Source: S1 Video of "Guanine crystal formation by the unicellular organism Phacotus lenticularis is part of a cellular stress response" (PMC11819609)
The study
The authors grow cultured, shell-less P. lenticularis in normal medium or in medium without phosphate, and use light, electron and X-ray microscopy to examine how the cells and their contents respond.

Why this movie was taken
It follows living cells that had spent 19 days without phosphate. Concentrated phosphate solution was gently pipetted into the dish just before imaging began. Widefield inverted microscope, 63x water-immersion lens. Grey levels are the monochromatic bright field image; overlaid green is the cross-polarized light signal, which reports birefringence, i.e. crystalline material; it is not a fluorescent label. There is one field of view, in the centre of a plain grey surround. The cells are not attached to the bottom, so they can drift. Images were taken every 20 min, and the paper says the cells were monitored for 24 h after phosphate addition; no clock is visible in the frames supplied. No scale bar is visible; the scale of this resized file is not known.

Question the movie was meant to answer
What, if anything, happens to phosphate-depleted cells and their birefringent material when phosphate is given back, and when?

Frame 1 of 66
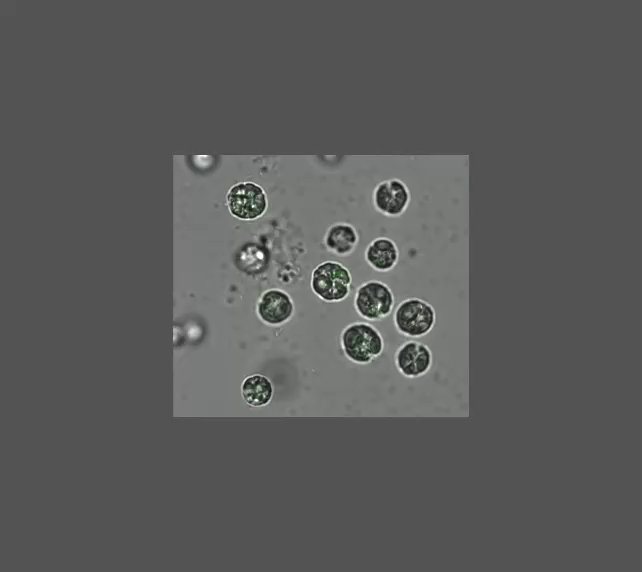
Phacotus is a single-celled, normally biflagellate green alga that usually builds a calcite shell, but these cultured cells lack one. Each cell's large chloroplast captures light and fixes carbon, while phosphate is needed for ATP, membrane phospholipids and nucleic acids. In green algae generally, phosphate starvation slows growth and division more than carbon fixation, so surplus carbon or nitrogen tends to be stored. After 19 days of starvation these cells have just been refed, and the experiment asks whether they resume growth and division, and whether their crystalline material persists or is consumed.

The eleven or so cells in focus are rounded, undivided and separate. Dark, lobed chloroplasts fill most of each cell, and the pale clefts and notches in several are probably gaps between lobes. Birefringent material is present inside many cells, but unevenly: one central cell has a strong patch beside its notch, others show scattered specks, and a few show almost none. The cells therefore probably start with different reserves or physiological states, though crystal orientation and focus also affect this signal. Birefringence alone cannot distinguish calcite, starch or purine crystals such as guanine. With phosphate only just added, this frame serves as the near-starved baseline.

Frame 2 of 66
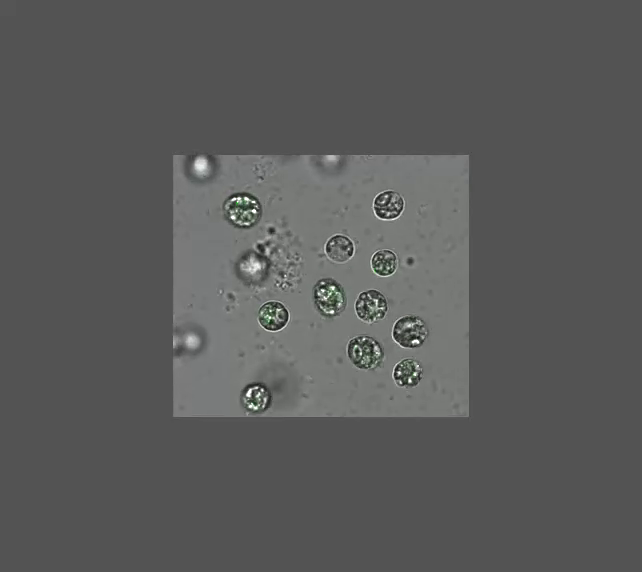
The cells have not begun to divide about 20 min after refeeding: the same eleven remain single and rounded. They may already be taking up phosphate, since starved algae in general raise their uptake capacity, but bright field cannot show this. The central cell now looks oval, more likely because it has turned than because it is elongating to divide.

Birefringent specks now appear in more places, including the lower-right cell and the two small cells that flank the central one on either side, whereas the upper-right cell and its small neighbour still show almost none. Net crystal formation this fast is possible but not established: the clefts have vanished and the cell outlines have changed, so the focal plane and cell orientation have shifted. The lower-right cell's near-absence of signal at baseline was therefore a poor guide to its reserves. The ring-like bodies in the left and lower-central cells may be pyrenoids, the chloroplast's carbon-fixing compartments. There is no convincing sign of crystal consumption yet.

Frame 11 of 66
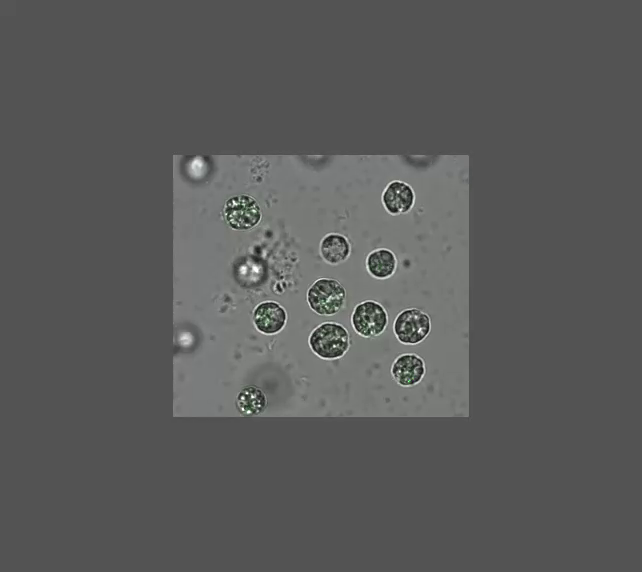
About 3 h 20 min after refeeding, the cells are still in a lag before division: all eleven remain single, with no cleavage furrow or daughter cells. In other green algae, regrowth after phosphate starvation begins with uptake and rebuilding of phosphate pools, RNA and membranes, and these cells are probably doing the same. Several look slightly larger, notably the lower-central and lower-right cells, but a focus change has brightened their rims, so growth is only suggested. The central cell is round again, which supports turning rather than elongation.

Most cells keep their birefringent material, now seen as fine specks scattered through the interior. Dense patches have come and gone as cells turned, so neither consumption nor new crystal formation is established. The upper-right cell and the pale, granular small cell still show almost none; the latter has not enlarged and may be less healthy. The lower-central cell has moved beside the central one while its neighbours barely shifted, perhaps by weak flagellar movement or by local drift.

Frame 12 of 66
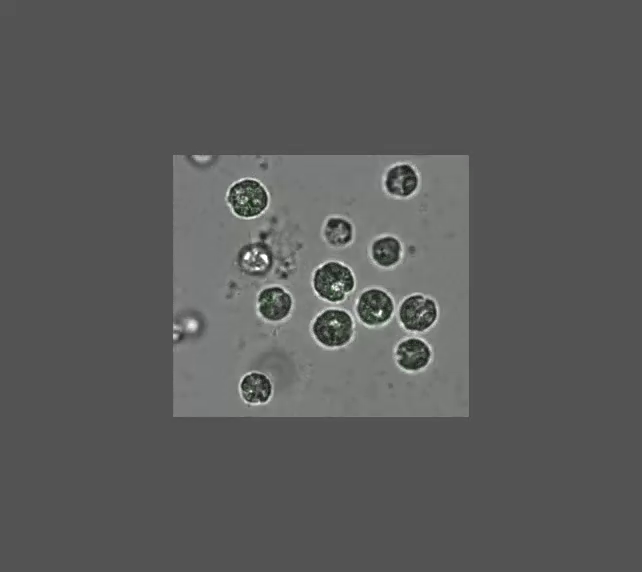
The cells remain in the lag before division at about 3 h 40 min: all eleven are still single. The notches now open in the central, right-hand and lower-left cells are probably not early cleavage furrows. They are one-sided, appeared in several cells at once and resemble the clefts at baseline, so gaps between chloroplast lobes brought back into view by a focus change explain them better. The curved pale band in the right-hand cell probably marks cytoplasm between the lobes.

Birefringent specks look weaker in most cells, especially the lower-right and upper-left ones. Crystal consumption could do this, but the bright granules in bright field faded at the same time, so a single 20 min step does not establish it. The small pale cell now shows a dark chloroplast beside a clear region, weakening the earlier suggestion that it is unhealthy. Cells and debris shifted together, which indicates drift rather than swimming.

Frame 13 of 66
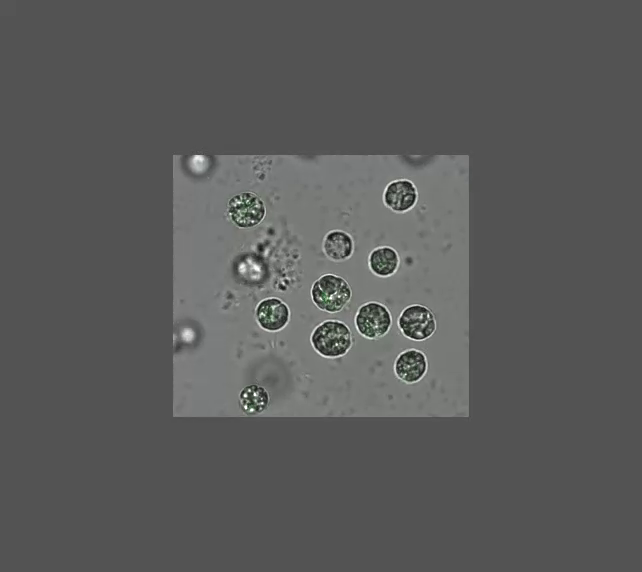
The crystalline stores have survived the first 4 h of refeeding in most cells. Birefringent specks are strong again in the upper-left, central and left cells, and they reappear in the lower-right cell and the small cell above and to the right of the central one. The weakening in the last note was therefore mostly an effect of focus and cell orientation, not consumption. The upper-left and lower-left cells now look packed with bright, refractile granules, but not all of these coincide with birefringence, so they may include storage bodies such as starch or lipid. The upper-right and small pale cells still show almost none.

No cell has separated into daughters. The notches in the central and right-hand cells are gone, which supports their being chloroplast clefts. Pale lines now outline a rounded dark compartment inside the central cell, whose edge is scalloped. Chloroplast lobes are the likelier explanation, but early internal cleavage is possible and would have to persist in later frames to be believed.

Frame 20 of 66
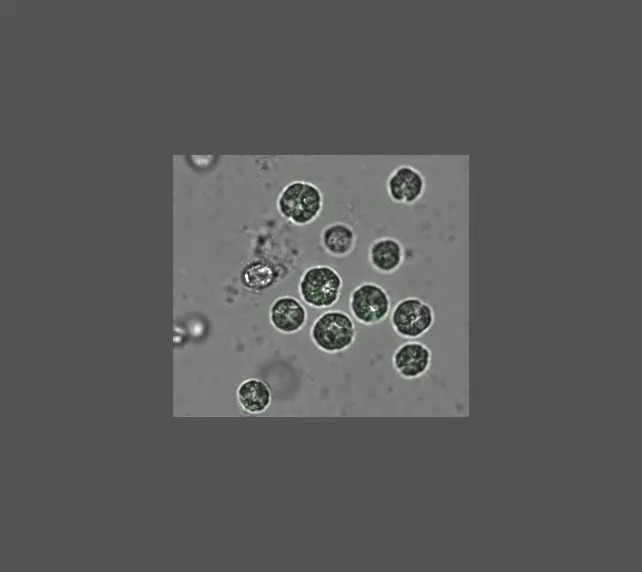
The cells are still in their lag at about 6 h 20 min: all eleven remain single, so 6 h of restored phosphate has not yet produced daughter cells. They are probably still rebuilding phosphate pools, RNA and membranes, which bright field cannot show.

The chloroplasts now show their lobes more clearly. Pale lines radiate from one spot in the central cell and persist over the last hour, while notches indent the upper-right and right-hand cells. The rounded compartment suspected earlier in the central cell did not persist, which weakens the case for cleavage. The radiating lines fit gaps between lobes better, although early internal division remains possible.

Birefringent material persists in most cells, with no steady loss. The upper-left cell moved toward the group in two similar steps between 4 h and 4 h 40 min, passing out of focus halfway, while its neighbours barely shifted, so it probably swam weakly or was carried by local flow. It now looks larger, but most of that change accompanied its return to focus, so it is poor evidence of growth.

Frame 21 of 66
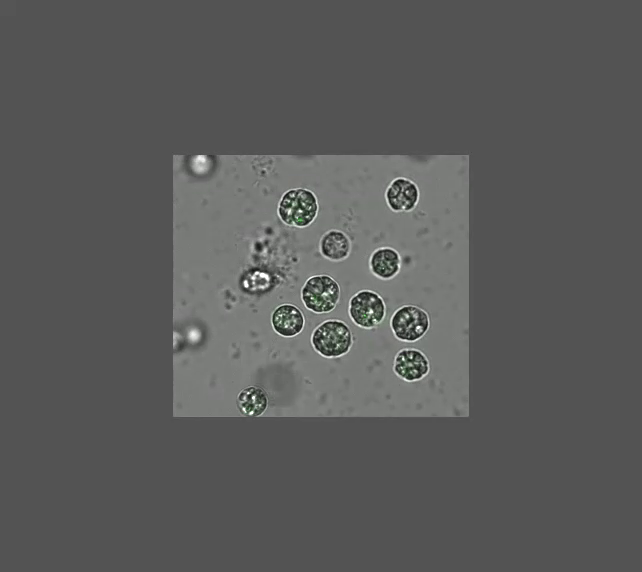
The cells are still in their lag at about 6 h 40 min: all eleven remain single, and no furrow has deepened. The notch in the right-hand cell has closed from view and the one in the upper-right cell is now shallow, so both were probably chloroplast clefts. Pale curved lines now outline rounded compartments in the upper-right cell and a wedge-shaped one in the central cell. Chloroplast lobes explain these best, but early internal cleavage would look similar and would have to persist.

Refractile granules stand out in nearly every cell at once, so a focus change revealed them rather than sudden synthesis. The right-hand cell has a conspicuous granule with little birefringence, which strengthens the case for a second, non-crystalline store, perhaps lipid. Polyphosphate is also possible, since other algae often build it up after refeeding. Crystals persist in most cells, including bright spots in the upper-left and right-central cells, with no net loss evident. The cells and debris shifted together, so they drifted.

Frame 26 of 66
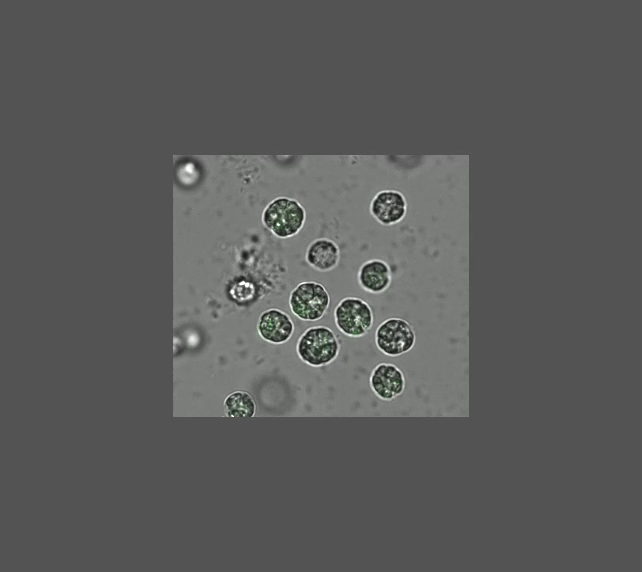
The cells remain in their lag before division at about 8 h 20 min: all eleven are single, and none has released daughters. Pale lines in the upper-right cell came into view, faded and returned in the same branching pattern about 80 min later, and are mostly hidden again now. They therefore mark lasting internal boundaries that pass in and out of focus. Because they have neither deepened nor multiplied, gaps between chloroplast lobes still explain them better than cleavage, though division inside the parent wall is not excluded. The scalloped edge of the upper-left cell fits lobes too.

The large granule in the right-hand cell also vanished and returned, so it is a persistent body, not a store being rapidly made or used. Crystals remain in the same cells as before, with no steady loss, while the upper-right and pale cells still show almost none. Probably the rebuilding of phosphate-dependent molecules continues without yet drawing visibly on these reserves.

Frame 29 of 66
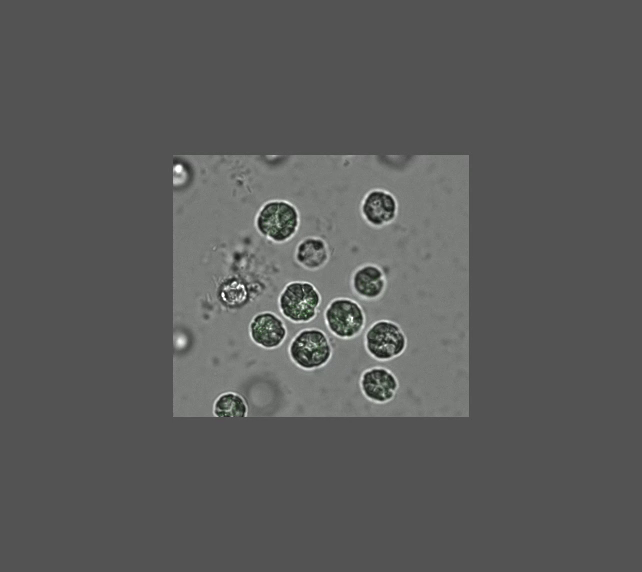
The cells are still in their lag at about 9 h 20 min: all eleven remain single, with no daughters and no convincing enlargement beyond the broader rims that a focus change produces. Over this hour the refractile granules faded from view in most cells while pale internal lines sharpened, most clearly in the upper-left and central cells. Because this happened across the field, a shift in focal plane explains it better than many cells using up stores or starting cleavage together.

The small pale cell again shows a clear region capped by dark chloroplast, as it did hours ago. This is probably a vacuole or nucleus-containing cytoplasm seen as the cell turns. The rounded pale bodies in the right-hand and right-central cells could likewise be vacuoles, nuclei or pyrenoids.

Crystals persist. In the central cell they stay concentrated in the half facing its right-central neighbour throughout the hour, which suggests they are held in place rather than tumbling freely. The upper-left cell's signal is weaker, but its granules faded too, so loss is unproven.

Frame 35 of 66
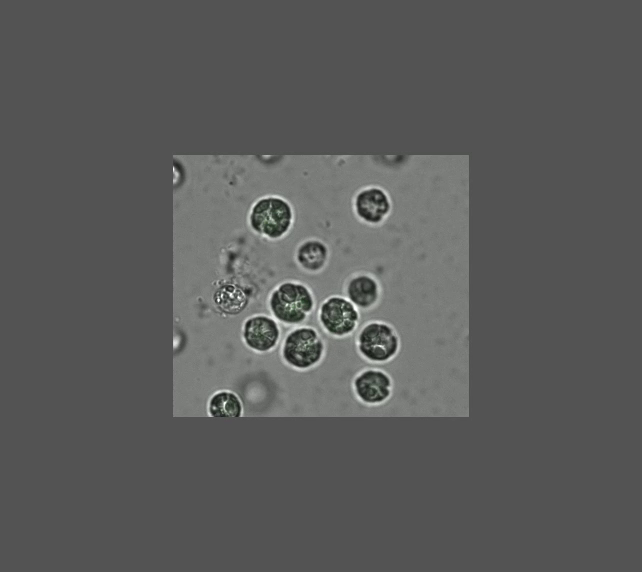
The cells still have not divided at about 11 h 20 min: all eleven remain single. Internal boundaries have become steadier in two of them. The right-hand cell has kept a bright arc near one edge for about an hour, and the central cell has kept a dark, rounded lobe bounded by a curved pale line. Such persistence makes early cleavage inside the parent wall worth watching for, but neither boundary crosses the whole cell, so the edge of a chloroplast lobe or cup remains more likely. The central cell's notch resembles the earlier clefts that closed again.

Birefringence has weakened over these two hours in several cells, including the left, lower-central and lower-right ones, while the central cell keeps clear signal near its middle. Focus has softened over the same period, and an equally soft frame at 3 h 40 min dimmed the field to about the same level before it recovered. Lost focus therefore explains the decline better than crystal consumption, which would have to persist once the cells sharpen again. The small cell beside the right-central one has probably drifted to another depth.

The pale cell beside the debris, now in focus, is translucent, lacks the dark chloroplast of its neighbours and has rod-like particles around it, probably bacteria. It may be dying or dead, so it was not counted among the eleven.

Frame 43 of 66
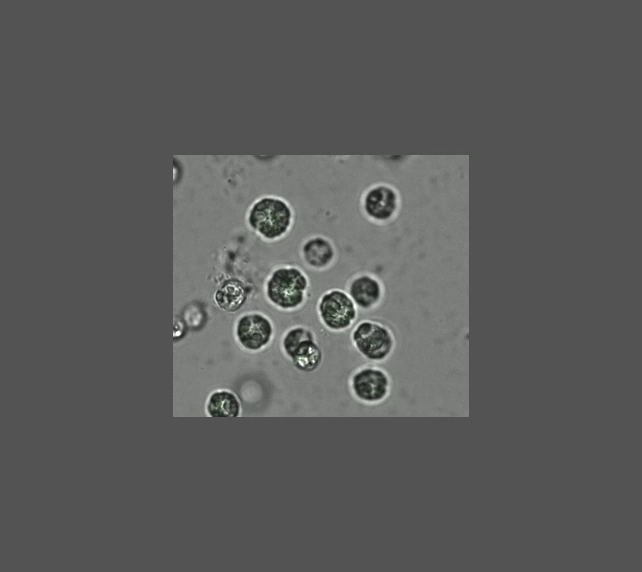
The first cell has divided. A pale line crossed the lower-central cell at about 12 h, its contents then drew away from a thin, swelling envelope and split, and by 13 h 20 min two smaller bodies were distinct inside. This fits the green-algal habit of dividing within the mother wall, which is later loosened or digested. The envelope formed a clear ring around the pair at 13 h 40 min and cannot be traced now, but so thin a wall could be hidden by a change of depth, so release is not shown. Further daughters could lie beneath the two.

One daughter carries bright granules and birefringent specks, so crystals can be inherited rather than fully consumed before division. The darker daughter shows little signal, but it lies partly out of focus.

The right-hand cell is following: its envelope has lifted since about 13 h and a pale band crosses its contents. Its persistent arc broke up as the contents rearranged at about 13 h, before this band appeared, so the arc was probably not the final division plane. The other cells remain single, including the crystal-rich central one, so the lag varies between cells.

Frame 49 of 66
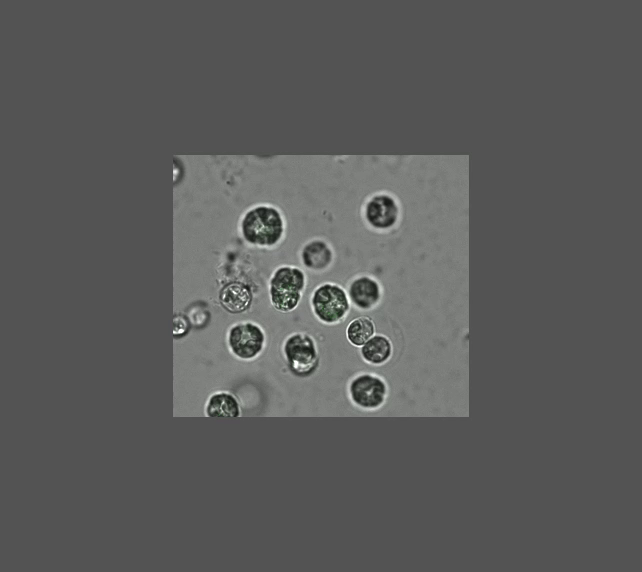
The right-hand cell has now divided, so cleavage in the lower-central cell was not an isolated case. Two overlapping daughters were distinct by 14 h 20 min, and by about 15 h 20 min they had rounded up and lay side by side while the thin envelope swelled away from them. It now survives as a faint arc well outside the pair. This is probably the mother wall loosening, perhaps by enzymes or swelling mucilage. Each daughter is about three quarters as wide as the mother was, close to what an equal split into two would give.

The central cell appears to be next: over the last hour it has elongated and developed opposing indentations at its waist. Turning could contribute, but the steady deepening favours division. Birefringent specks lie in both halves, so it has not exhausted its crystals before cleaving. The right-hand daughters show almost none, but their mother also showed very little throughout, so this does not point to use during division.

The lower-central daughters still overlap, and faint arcs of their envelope were traceable again within this interval, so they too have probably not been released. The other cells remain undivided at 16 h.

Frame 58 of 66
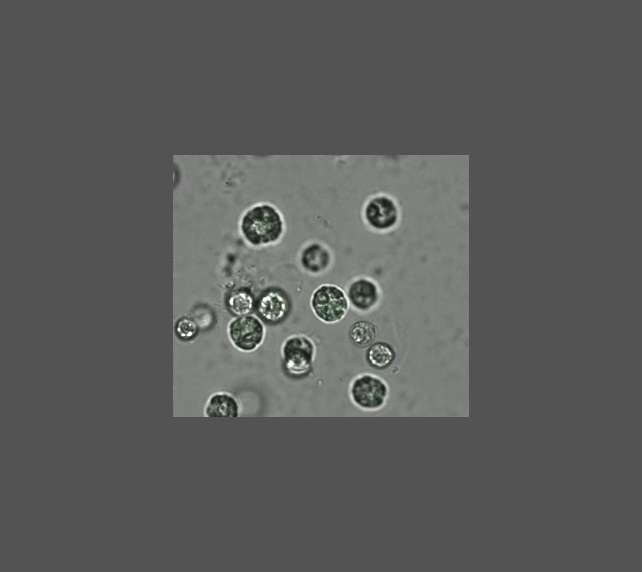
The central cell has apparently completed the cleavage begun before 16 h. By about 16 h 40 min its halves lay at different depths, one dark and one granular, and by 17 h 20 min only the granular one remained in view. Nothing was seen leaving, so the other daughter probably turned underneath it. The visible daughter still holds clear birefringent specks, so crystals outlast division here too, though the amount lost cannot be judged.

The right-hand daughters have moved slightly farther apart but stay close together beside the faint outer envelope at 19 h, with no sign of swimming. They look paler and more granular, partly from a focus change, and still show little birefringence. The lower-central pair also remains overlapped, so separation is slow compared with cleavage.

The right-central cell now shows rounded compartments and the left cell curved internal lines. Either could be starting to cleave, but chloroplast lobes remain possible. The upper-left, upper-right and lower-right cells are undivided, so recovery remains unsynchronised.

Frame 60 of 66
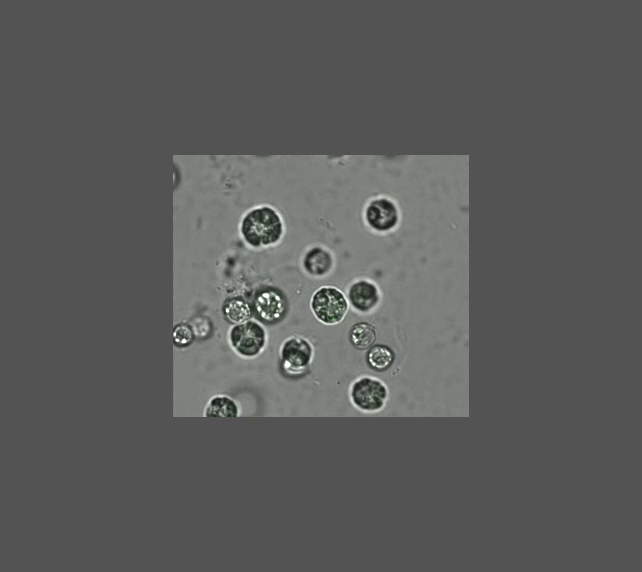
The cells are in a quiet stretch at about 19 h 40 min: no further cell has visibly cleaved in the last 40 min. The left cell's curved internal lines have given way to pale lines that radiate from one point, and the right-central cell's compartments have blurred, leaving one rounded body near its edge. A division plane should persist or deepen, so turning chloroplast lobes now explain both better than early cleavage. The new notches in the upper-left and lower-right cells probably have the same cause.

The right-hand daughters have not moved farther apart and still lie beside the faint outer arc. The daughter nearer the right-central cell sits inside its own thin ring, perhaps a newly made wall, though an edge effect of focus is possible. In the lower-central pair, the granular daughter is now mostly hidden by the darker one, so the pair has turned without separating.

Crystals persist in the upper-left and right-central cells. The central daughter shows fewer birefringent specks while its refractile granules stand out more, which fits a change of focus or orientation as well as crystal loss.

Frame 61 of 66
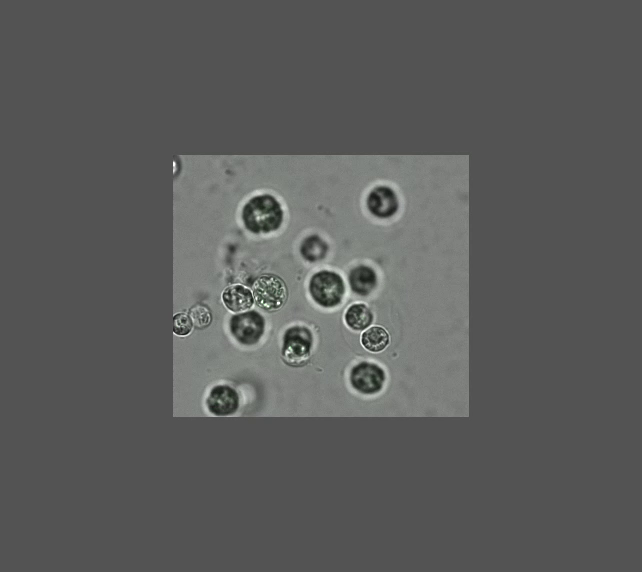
The right-hand daughters are still held inside the expanded mother envelope at 20 h: its faint outline is traceable beside the pair, and all have drifted together. Division is thus finished but release is not, probably because the wall or mucilage is dispersing slowly. With the focal plane now nearer their depth, the daughters look dark and compact again, so their recent paleness was largely optical and not loss of pigment. The nearer one no longer shows a distinct separate ring, so that ring remains weak evidence for a new wall. It carries a few birefringent specks, so this pair is not entirely crystal-free.

The same change of depth has turned the glaring granules of the central body into fine grains, with birefringent specks clear again; the previous dimming was not crystal loss. In focus, this body is about nine tenths as wide as its mother was, whereas the right-hand daughters are about three quarters of theirs. Either two daughters lie stacked within one outline, or the cleavage did not finish; the two overlapping outlines seen at 17 h favour stacking, but one body is all that can be resolved.

The lower-central pair remains overlapped, with strong birefringence where the two daughters overlap, so it cannot be assigned securely to either. No new cleavage is visible, and the left cell's radiating lines have vanished, as chloroplast gaps would when the focus or cell orientation changes.

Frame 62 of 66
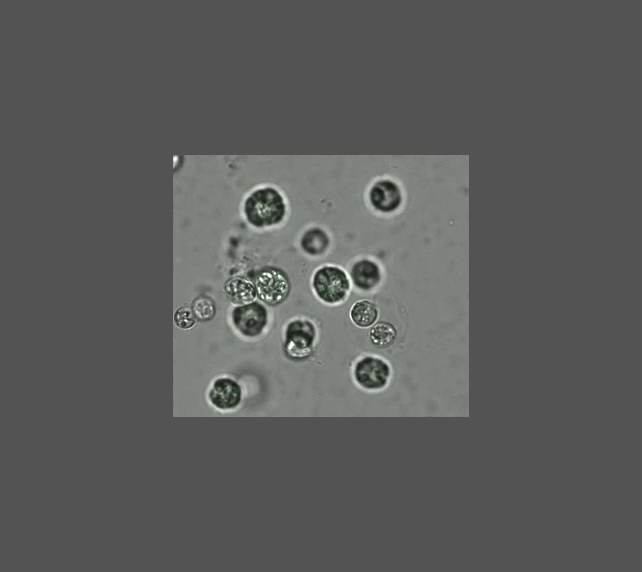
The cells are in another quiet interval at about 20 h 20 min: none visibly cleaves, and neither daughter pair separates appreciably. The right-hand daughters keep nearly the same spacing beside the faint arc of the mother envelope, so release still lags far behind cleavage. The internal rosette of the farther daughter has become a field of granules, more likely because of focus or turning than reorganisation.

The right-central cell now shows pale lines radiating from its middle and a small notch, while the lower-right cell has a notch too. These resemble the chloroplast clefts that came and went before, and do not yet indicate division.

Birefringence where the lower-central daughters overlap has dimmed sharply in 20 min, while the central cell's refractile granules glare again. Focus or crystal orientation can explain both, so neither shows stores being used or made. Drift has brought two adjoining small cells at the left edge further into view. They are about the size of the right-hand daughters, but a similar adjoining pair already floated there, out of focus, when imaging began. If this is the same pair, it is not a product of division after refeeding.

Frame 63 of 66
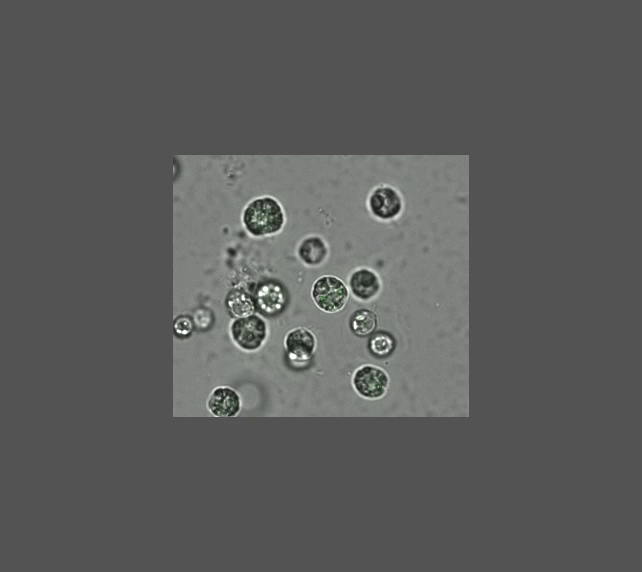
The cells are still in a quiet interval at about 20 h 40 min: none visibly cleaves and neither daughter pair separates further. The right-hand daughters keep their spacing as the whole group drifts. The faint mother envelope is now hard to trace, but this does not show that it has dissolved, because the focal depth changed.

Crystals clearly remain in undivided cells nearly 21 h after refeeding. Birefringent specks sharpen in the right-central and lower-right cells while they fade in the central cell, whose refractile granules now appear as a glaring peripheral ring. Opposite changes in cells lying at different depths fit a focal shift better than simultaneous crystal formation and consumption.

The right-central cell's radiating lines have given way to granules and a rounded pale body, perhaps a vacuole or nucleus, again favouring chloroplast clefts over cleavage. The lower-right notch has not deepened. The small left-edge pair stays together, compatible with sisters but not proof.

